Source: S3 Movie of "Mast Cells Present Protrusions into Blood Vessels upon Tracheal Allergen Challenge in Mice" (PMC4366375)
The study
The authors use two-photon imaging of freshly excised mouse tracheas, slit open, pinned flat and superfused with oxygenated medium at 37°C, to compare where mast cells and dendritic cells sit and how they behave, with or without ovalbumin allergen challenge.

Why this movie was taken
It is part of the examination of how dendritic cells probe their surroundings near the airway epithelium. Green is CD11c-YFP, which marks dendritic cells (the authors note that some may equally be called macrophages). Blue is Hoechst 33342, applied by transient immersion to label epithelial cell nuclei. Single panel. Treatment is not certain: the caption gives none, but a figure legend links this movie to a saline (PBS)-treated trachea. The exact frame interval is not given; live imaging in the study generally used one stack every 20 s to 1 min, for 20 min to 1 h. There is a white scale bar, but its length is not stated; the time label is cut off and unreadable.

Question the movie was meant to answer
What do the dendritic cells and any processes they have do over time, among the epithelial nuclei?

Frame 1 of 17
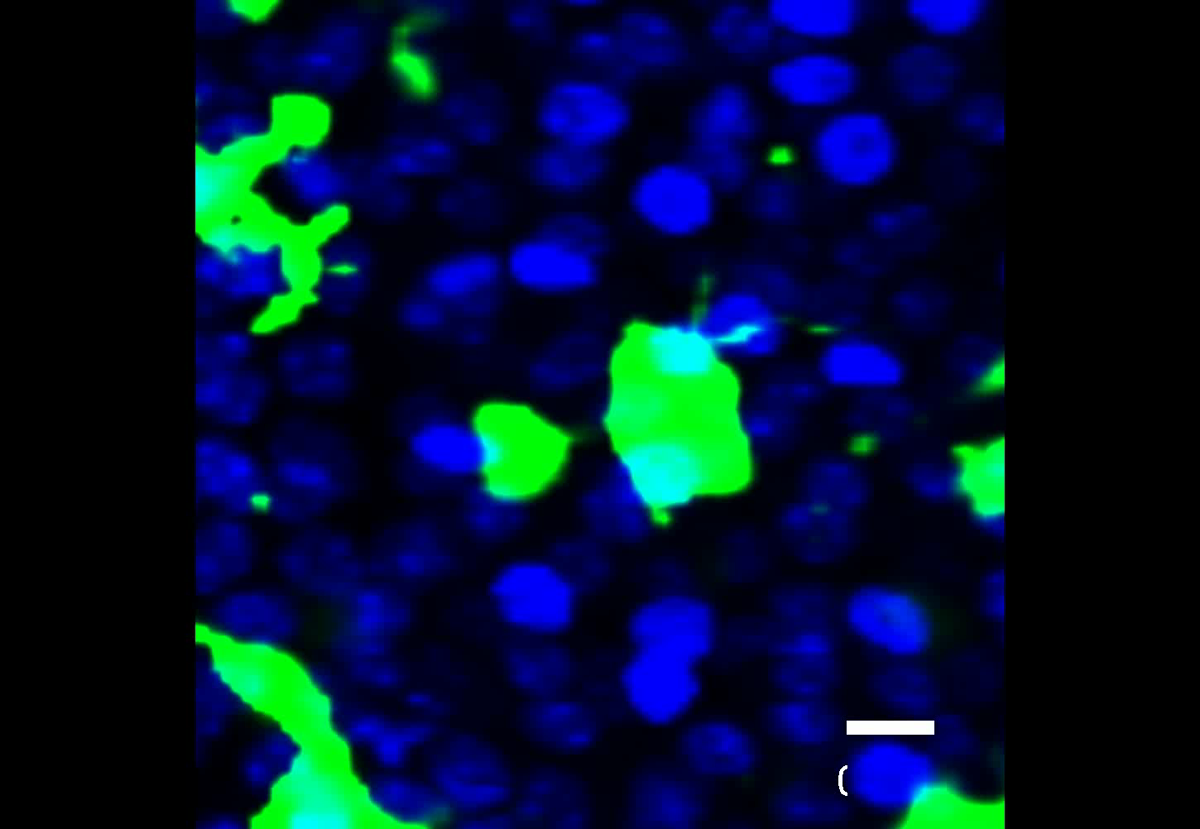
The airway lining pairs an epithelial barrier with antigen-presenting cells that survey it. In mouse trachea, ciliated, secretory and basal cells form a pseudostratified sheet, and dendritic cells sit in and just beneath it. In mouse conducting airways, intraepithelial dendritic cells are described as branched and sessile, and the amoeboid ones beneath the epithelium as motile [PMC7053491]. Both types can take up material and prime T cells, and their processes are probably actin-driven. The movie asks whether probing is done by moving processes, by crawling, or by both.

At the start, the CD11c-YFP cells differ widely in shape among the Hoechst-labelled epithelial nuclei. One large, compact cell, or possibly two touching cells, sends out fine processes. One of them passes along or over a neighbouring nucleus, and a faint, beaded YFP trace continues its line to the next nucleus, so this process may already reach that far. A smaller rounded cell beside it has a faint, short extension pointing toward it. Another cell is broadly branched, with blunt arms curving around nuclei, and another is elongated. Other isolated YFP spots are probably processes cut off by the optical section, though cell fragments are possible.

Hoechst overlaps the large cell in two strong patches and a fainter central one; these could be its own nucleus, nuclei above or below, or engulfed material. One frame cannot show which processes are active, and the likely saline treatment suggests a baseline without allergen.

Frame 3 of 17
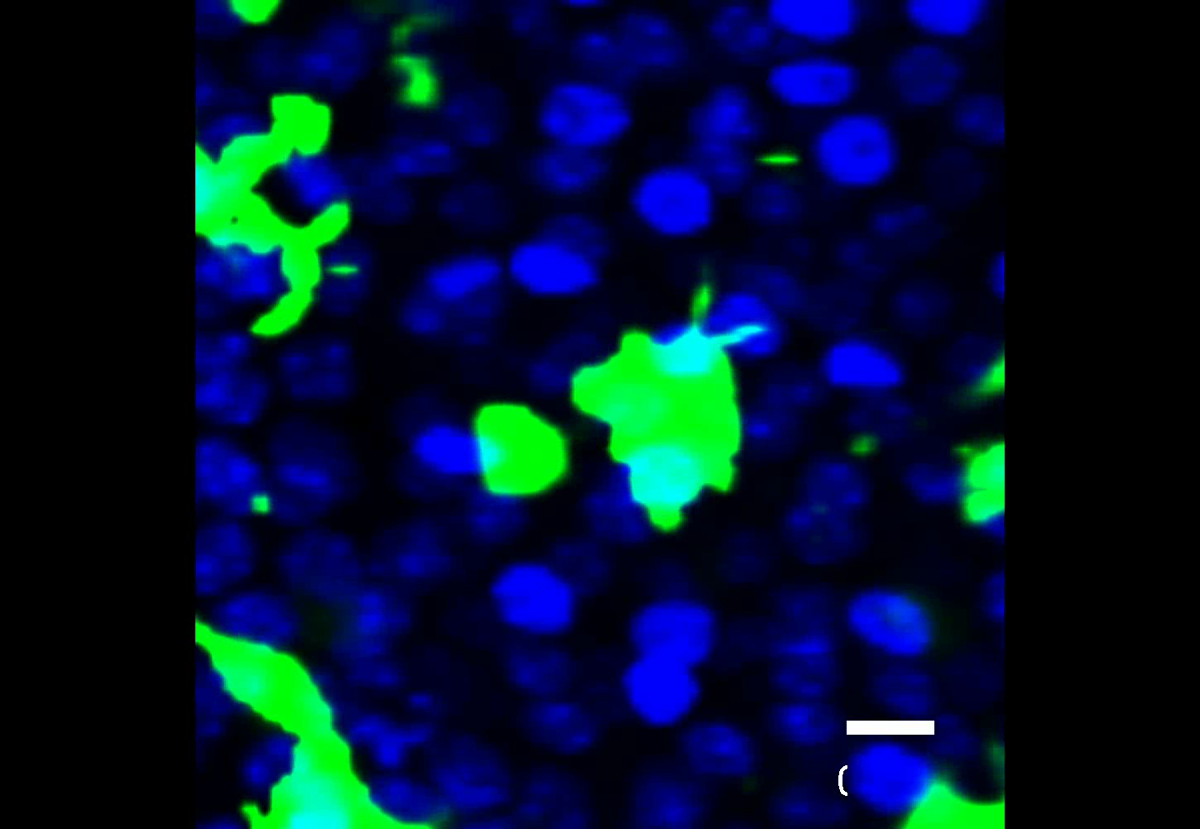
The large CD11c-YFP cell is remodelling its edge without crawling. Over two frame steps it pushes a blunt lobe out on the side facing the smaller cell, by about half a nuclear width. Its far lower corner bulges and then draws back, while the small knob at its base widens. Surrounding nuclei hold still, so this is cell movement rather than tissue drift. Such lobes are probably driven by branched actin at the front, with myosin contraction withdrawing the other edge; neither is labelled here.

The process over the neighbouring nucleus keeps its near stretch but loses its far reach: the beaded YFP trace breaks up, leaves a weak spot beside the next nucleus, and is almost gone two steps later. The far part has probably been withdrawn, or thinned below detection. The second process becomes more distinct, by growing or by moving into the optical section.

The smaller cell's short extension blurs into faint YFP spanning the space to the large cell, then fades as that cell rounds. A thin, passing contact is possible, but no lasting one is evident.

As the large cell's upper edge shifts, part of the Hoechst patch there is uncovered, favouring an overlapping neighbour's nucleus over its own. The branched cell mostly keeps its shape, so activity differs between cells.

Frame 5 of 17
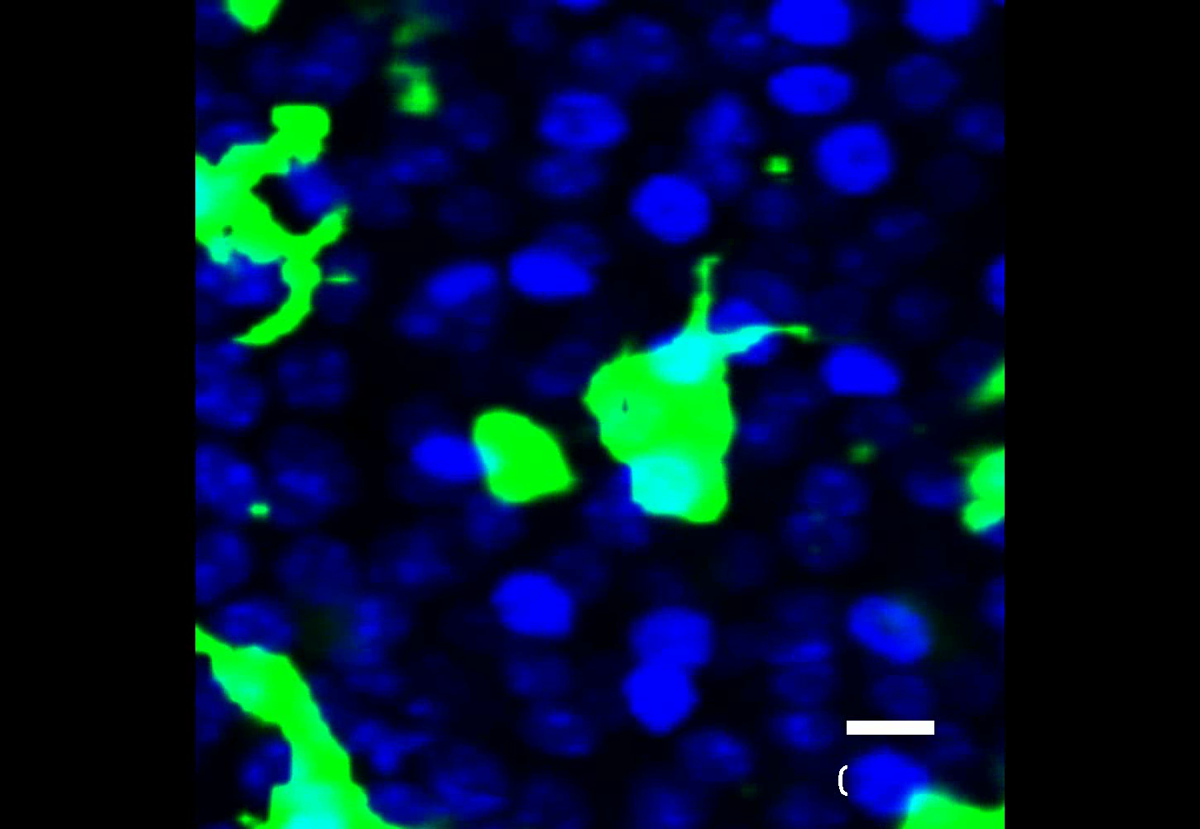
The large CD11c-YFP cell is now probing with its fine processes while its body stays in place. The process over the neighbouring nucleus lengthens past it again by more than half a nuclear width, close to the line of the earlier beaded trace. A thin tip appears first, then the stretch behind it thickens. The second process roughly doubles its reach and ends in a bent, slightly swollen tip. Actin probably drives this growth, with cytoplasm filling in behind. Nearby nuclei keep similar focus and shift together with the cell by only about a tenth of a nuclear width, so a depth change or drift alone is unlikely.

The lobe facing the smaller cell has partly withdrawn, so it was a transient protrusion. A notch beneath it fills in, leaving a small dark gap in the YFP over the faint central Hoechst patch, perhaps a trapped pocket of fluid or a vacuole; uptake is not shown. The cell's base merges its knob and corner into one broad lobe.

The smaller cell draws out a blunt point toward the large cell but does not reach it. The branched cell slightly extends its lower arm, so it too is active, though less so.

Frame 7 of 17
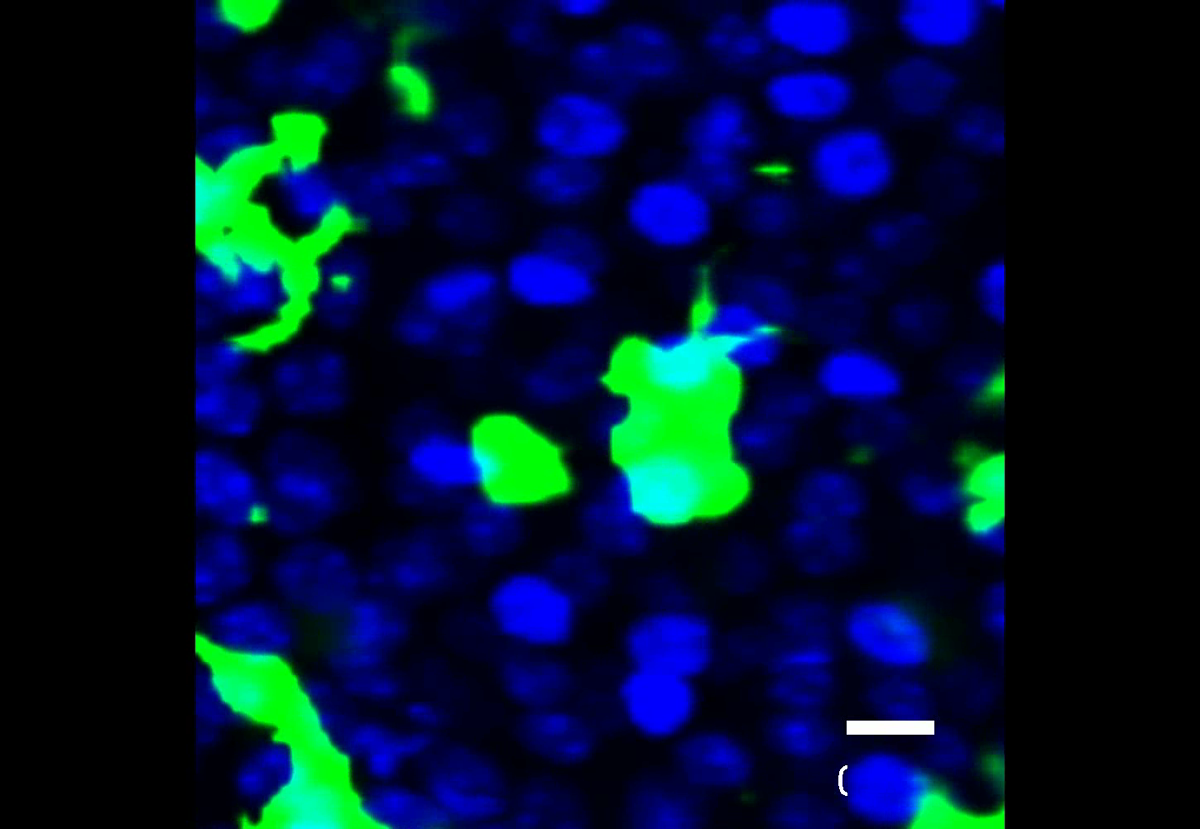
The large CD11c-YFP cell now switches from extending to withdrawing on two fronts. The process that had passed the neighbouring nucleus first dims and thins along its far stretch, then shortens to end just beyond that nucleus. The other process first stretches its bent tip a little farther on a thinner stalk. Its outer half then dims to a faint, angled trace while its base thickens, as if cytoplasm were being drawn back before the tip is fully gone. A slight depth shift could explain some of the fading, though nearby nuclei stay similarly sharp. Probing reaches therefore look brief, probably because actin in the processes is disassembled or pulled rearward.

The side facing the smaller cell also pulls in, and the dark gap opens to the outside and widens into a notch, with faint Hoechst beneath. A cleft between lobes fits better than a vacuole, with no sign of uptake. Meanwhile the opposite lower corner bulges outward, so withdrawal and protrusion are local and simultaneous.

The smaller cell keeps its blunt point, but the space between the two cells widens. The branched cell only adjusts its arm tips.

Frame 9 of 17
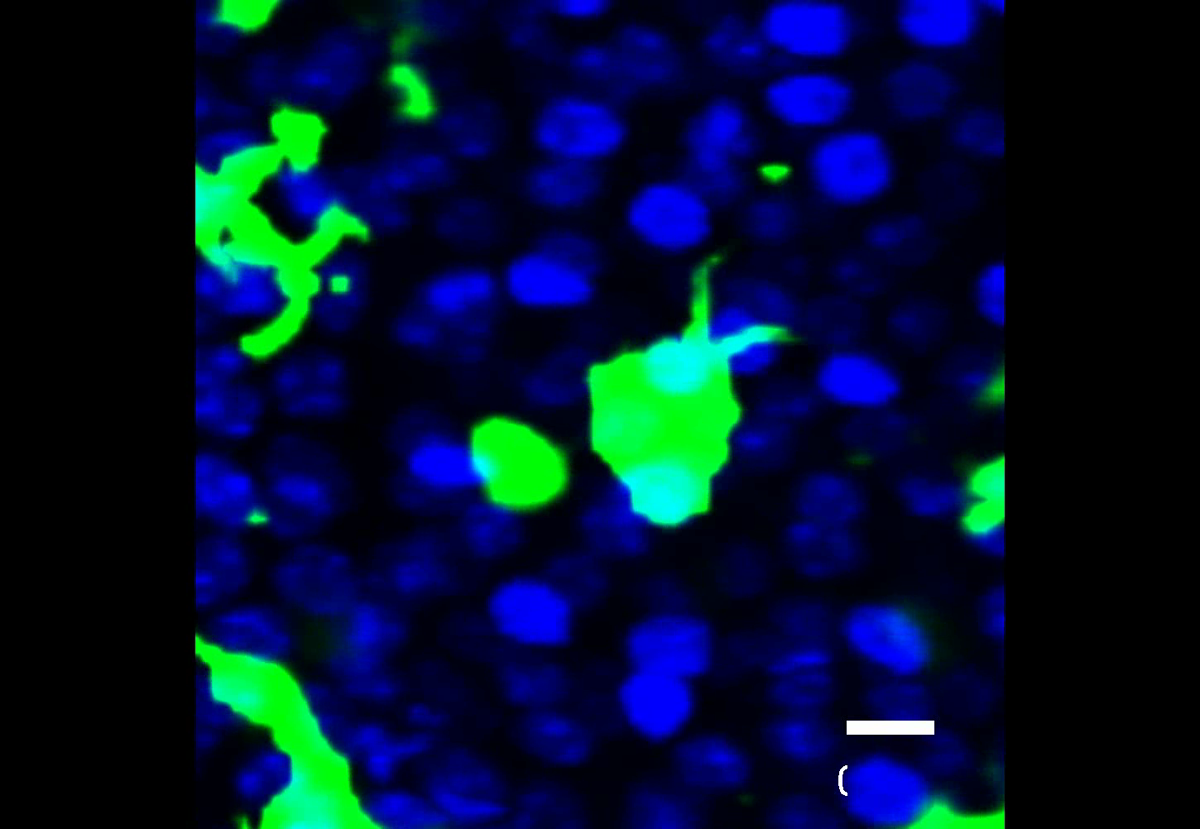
The large CD11c-YFP cell reverses its earlier pattern, spreading toward the smaller cell while withdrawing its opposite lower corner. It fills the notch and flattens into a broad front, so cytoplasm has probably been redistributed within an anchored body, through actin-driven protrusion on one side and contraction on the other. A small lobe also pushes past its base and is gone one frame later.

The process over the neighbouring nucleus reaches out again along much the same path, then its thin tip pulls back while the remaining part stays thicker than before. The earlier withdrawal was thus one phase of repeated probing, perhaps along a gap between epithelial cells. The other process rebuilds into a longer, more even stalk with a bent tip.

The two strong Hoechst patches stay fixed as the cell's outline shifts, and the faint one in the notch is now covered, favouring overlapped neighbouring nuclei, though its own nucleus could also stay put. The smaller cell rounds up without contact; the branched cell extends one arm tip and blunts another.

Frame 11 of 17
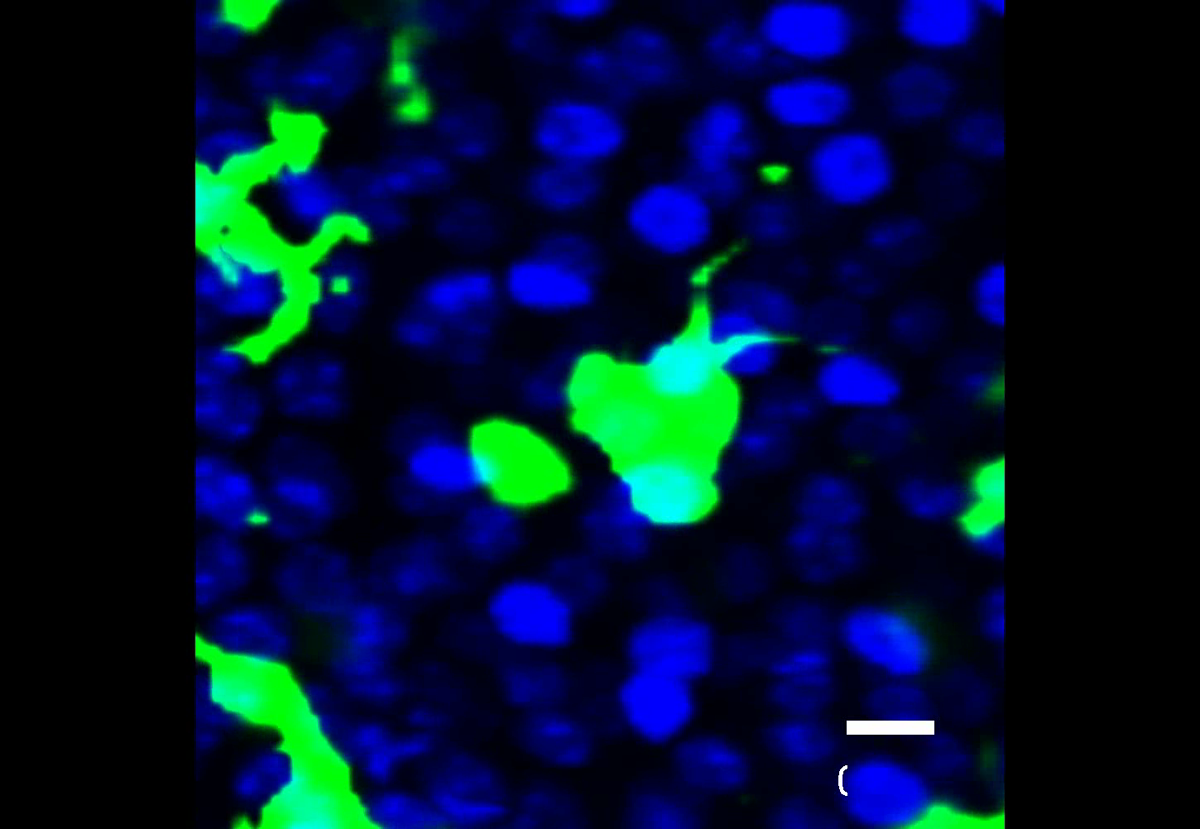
The large CD11c-YFP cell extends both fine processes together while its body stays anchored, so probing has entered another outward phase. The process over the neighbouring nucleus first thins as its tip advances, then reaches almost to the next nucleus, which supports repeated searching along a preferred path, perhaps between epithelial cells. The other process thickens into a stalk, then sends a narrow, beaded stretch off at an angle. Gaps in YFP along both could be necks too thin to detect, stretches outside the optical section, or breaks; shed fragments are not established.

The broad front gathers into a rounded lobe, pushing out by about a quarter of a nuclear width beside the smaller cell. The base tapers briefly, then swells on its opposite corner. Body protrusion and process extension can therefore coincide, probably through separate local actin control.

The smaller cell regains a blunt point, still without contact. The branched cell sharpens one arm tip and bends another, while surrounding nuclei stay put.

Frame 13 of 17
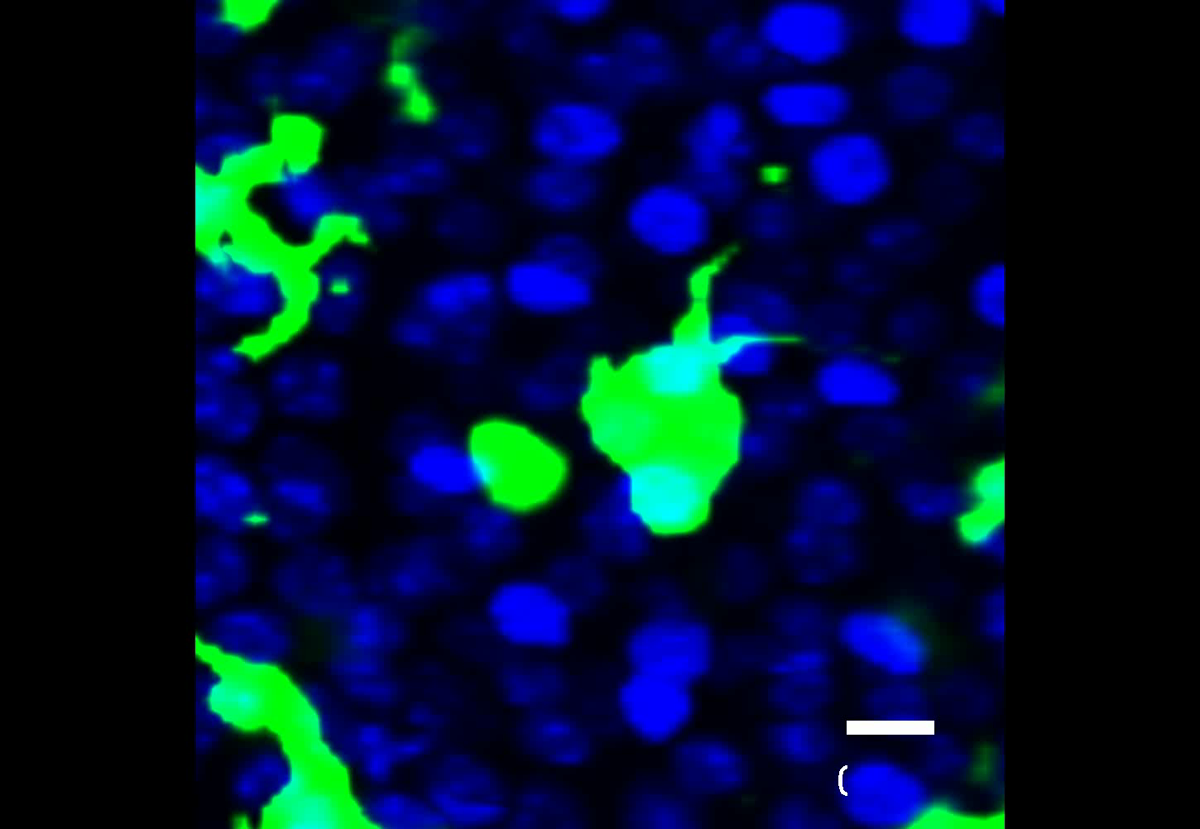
The large CD11c-YFP cell redistributes its body again without migrating. Its lobe first sags toward the smaller cell, narrowing the space between them to about a quarter of a nuclear width, then draws back and leaves a small spike at its upper corner. As the lobe withdraws, the opposite flank stays full and the base extends past its fixed Hoechst patch. Contraction on one side may be pushing cytoplasm into the others.

Both processes stay extended. The bent stalk keeps its reach, becomes continuous and thickens at its root, so the earlier gap was probably a thin or out-of-plane neck, not a break. The process over the neighbouring nucleus brightens along its outer stretch. That stretch then dims, while a faint thread shows much farther out, along the border of the next nucleus to its far end. This could be a tip advancing on a strand too thin to detect between, or part of the process leaving the optical section; full withdrawal does not fit.

The smaller cell loses its slight point, still without clear contact. The branched cell reopens a small gap near its body and reshapes its arm tips, and the elongated cell narrows at its upper end and swells just below, so remodelling is not confined to one cell.

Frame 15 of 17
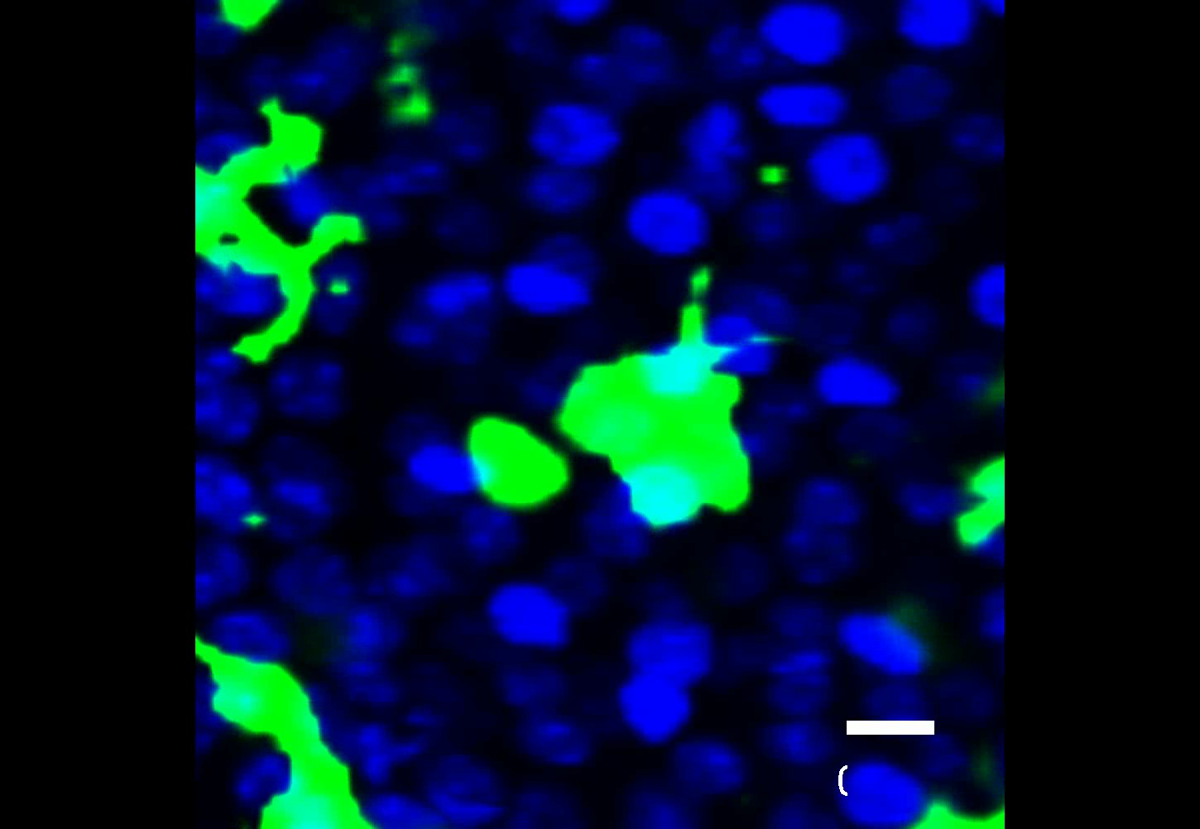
The large CD11c-YFP cell now pulls both processes back while its body spreads, again without migrating. The process over the neighbouring nucleus first swells along its outer half, with a bead still visible beside the next nucleus, so part of the earlier loss was probably thinning below detection. It then shrinks to a short thread. The bent stalk thins in the middle and loses its angled tip, ending in a bead beyond a faint neck. Synchronous withdrawal could mean cell-wide contraction, though each process may simply have collapsed locally.

The body absorbs its corner spike into a broad lobe that again narrows the space to the smaller cell to about a quarter of a nuclear width. A dim gap remains, but thinner contact could be hidden by blur. The opposite flank bulges high, then lower down as a new lobe, while the base recedes to its fixed Hoechst patch.

A dark dot within the body lasts one frame. It lies over the faint central Hoechst patch, almost where the earlier gap opened into a notch, so the cell probably thins or parts repeatedly over the same underlying spot, perhaps an epithelial cell. A vacuole is less likely.

The branched cell regrows a short spike and blunts another arm tip.

